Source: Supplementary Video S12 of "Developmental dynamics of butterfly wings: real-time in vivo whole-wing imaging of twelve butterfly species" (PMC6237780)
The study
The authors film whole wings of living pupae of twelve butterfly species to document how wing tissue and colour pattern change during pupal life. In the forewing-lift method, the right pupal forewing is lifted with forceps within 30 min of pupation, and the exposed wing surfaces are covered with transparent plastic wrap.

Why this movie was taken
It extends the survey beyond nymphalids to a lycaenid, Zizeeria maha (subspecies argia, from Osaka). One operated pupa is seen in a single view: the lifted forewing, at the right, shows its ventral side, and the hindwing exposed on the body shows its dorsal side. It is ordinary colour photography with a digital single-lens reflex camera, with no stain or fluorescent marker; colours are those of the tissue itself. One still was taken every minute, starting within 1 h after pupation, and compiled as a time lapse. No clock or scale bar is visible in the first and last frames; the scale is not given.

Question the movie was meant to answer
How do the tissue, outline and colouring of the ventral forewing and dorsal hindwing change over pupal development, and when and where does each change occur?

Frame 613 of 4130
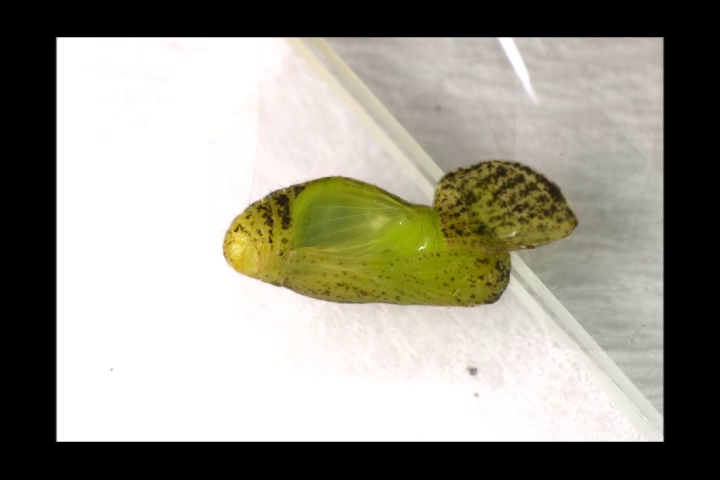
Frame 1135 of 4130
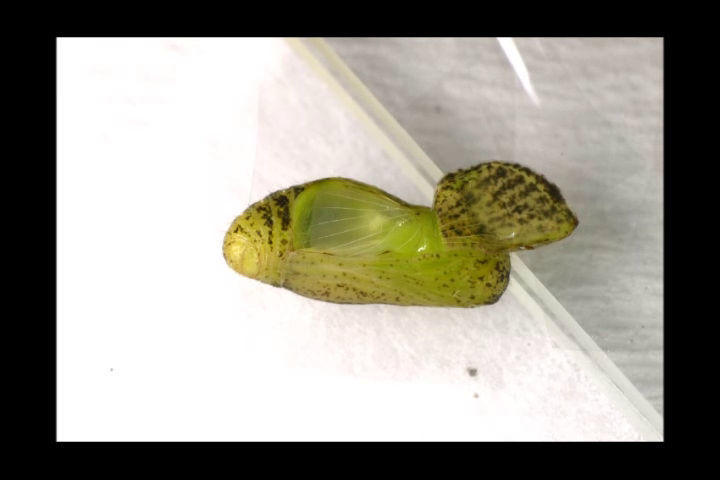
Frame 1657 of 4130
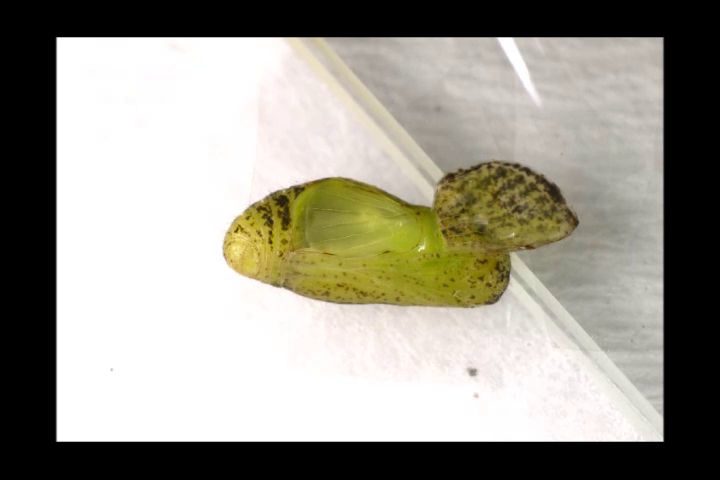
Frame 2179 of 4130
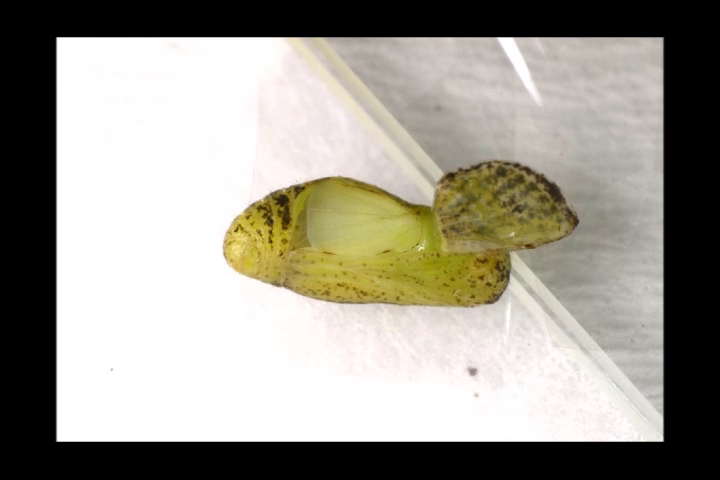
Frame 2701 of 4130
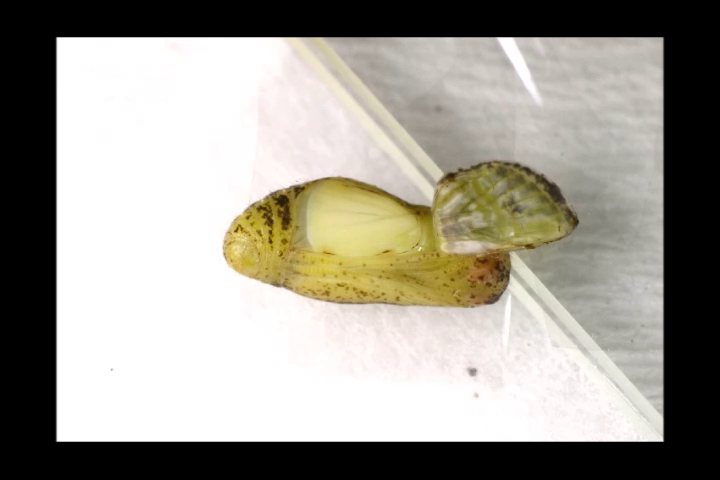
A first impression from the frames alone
Both wings remodel their margins at nearly the same time, though one is lifted off the body. The hindwing's tissue edge stops holding and steps outward at about 1317-1400 to form a single pale border. Over much the same stretch, a green strip inside the forewing margin peaks (to about 1400) and then disappears (by about 1540). Joining of separately retracted wing sheets has been described in the forewing of this species (PMC8320941). What seems new is the hindwing's outward step and its near coincidence with fluid change in a displaced forewing. A shared hormonal cue or hemolymph pressure change could time both, while local damage would be expected to desynchronise them. Sheets and fluid are not resolved, so joining and drainage are inferences.

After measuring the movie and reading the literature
Both wings finish trimming their edges hours apart
In two filmed blue-butterfly pupae, the hindwing's trimmed edge reached its half-way point of closing about two to five hours before the green rim of the folded-away forewing was half faded, a coupling that one shared developmental schedule would explain.

The cause of the coincidence was not tested and cannot be from these films. What can be checked is whether the two margin events occur, and when.

A butterfly's pupal wing is larger than the adult wing. Tissue outside the future outline is removed and the upper and lower cell sheets, first of different outline, come together. The first reader saw this in a Zizeeria maha hindwing while a green strip came and went in the lifted forewing.

The events are real. In S12 the hindwing's inner edge holds until about frame 1300 while an outer edge travels inward; at about 1317-1338 the dark gap fills and one pale border is left. Fixed marks and background do not change. The 'outward step' is 3-5 px on rows 215-230, but on rows 240-245 it is a handover between edges, after which the border moves inward. The forewing rim greens from about 950, peaks near 1370, is half gone at 1485 and gone by about 1550. It probably lies on the outer/hind margin, not the leading edge (inference).

By half-times the hindwing leads by about 5 h in S12 and about 2.3 h in the other Z. maha movie, S13: 2 of 2 pupae. Against a fixed order, the S13 rim starts to fade before its hindwing gap closes, and S12's lower tip fades earlier than the rest. Closure comes at about 44.5 h and 72 h, so the wings agree better than the animals do, but shared temperature would give that too. Only 1 of 5 other movies repeats the pairing; Lycaena showed no step and three could not be timed.

The biology is mostly known. The source paper describes peripheral adjustment in both wings, overlap and re-expansion, marks this hindwing edge in Fig. 8a, and says the forewing lags in Junonia. A later paper on this species shows separate retraction, trapped haemocytes, coalescence at 76 h and a whitish edge in the forewing. The strip is most simply fluid or blood cells at the retracting rim, which these films do not resolve.

What is left is an interval measured in two animals. A shared schedule explains it. A single pressure pulse is not excluded but is weakened: the S12 hindwing interior greens at closure, yet so, more slowly, does the ventral body, and S13 shows only a gradual rise. Several pupae at one temperature, or ligating the forewing base, would decide.

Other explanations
1. Common pressure or haemolymph pulse (about 10% as trigger). For: the S12 hindwing interior greens (G-B 65 at 1295, 85 at 1442) while the abdomen stays at 73-74. Against: the ventral body also greens over a longer time (92 at 1197, 106 at 1687), so the colour change is not special to the hindwing; in S13 the hindwing-minus-abdomen rise is gradual from about frame 1160 with no step; forewing sectors clear at different times. Untested directly.
2. Pure contrast change with no movement (about 5%). For: part of the step is an edge handover and the contrast later reverses. Against: two lines converge in the kymographs while fixed marks stay put.
3. Lighting, drift or splice artefact (under 3% in S12; about 10% for S13 timing). S12 background is flat. S13 has a brightness step near 1405; differential signals survive it.
4. Wounding or drying of the lifted wing (about 5%). Against: the wing later whitens and makes spots; the source sees peripheral dynamics without surgery (n = 1). No same-animal unlifted control.
5. Chance coincidence (about 15%). Two pupae agree to a few hours; n = 2 cannot exclude it.

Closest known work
PMC8320941 (opened): same species, forewing-lift. Same: sheets retract separately, haemocytes crowd at the moving edge, sheets coalesce at 76 h (119.5 h in a cold-reared animal), whitish edge, then slow expansion. S13's forewing half-fall at about 74 h is close to that 76 h. Differs: forewing margin only; no timing against the hindwing of the same animal in the parts I read.
PMC6237780 (source, opened): same events in both wings at low resolution, forewing lag stated for J. almana.
PMC3931798 and PMC13026668: search openings only, not opened.
Left as new: the measured interval between the two wings' margin events in 2 Z. maha pupae.

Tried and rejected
Maximum-gradient tracking alone: jumps between edges at 1317-1338 and overstates the step on rows 240-245. Raw S13 colour traces: crossings at 1401 and 1529 coincide with whole-frame brightness steps, replaced by differential measures. Hindwing-specific fluid influx: weakened by ventral-body greening and a gradual S13 trace. 'Hindwing always first': dropped as a general claim, since the S13 rim peak precedes closure. Lycaena kymographs: no closing step. Junonia, Pieris, Vanessa: two-wing timing not possible by eye. Literature searches in checks found no paper timing both margins.

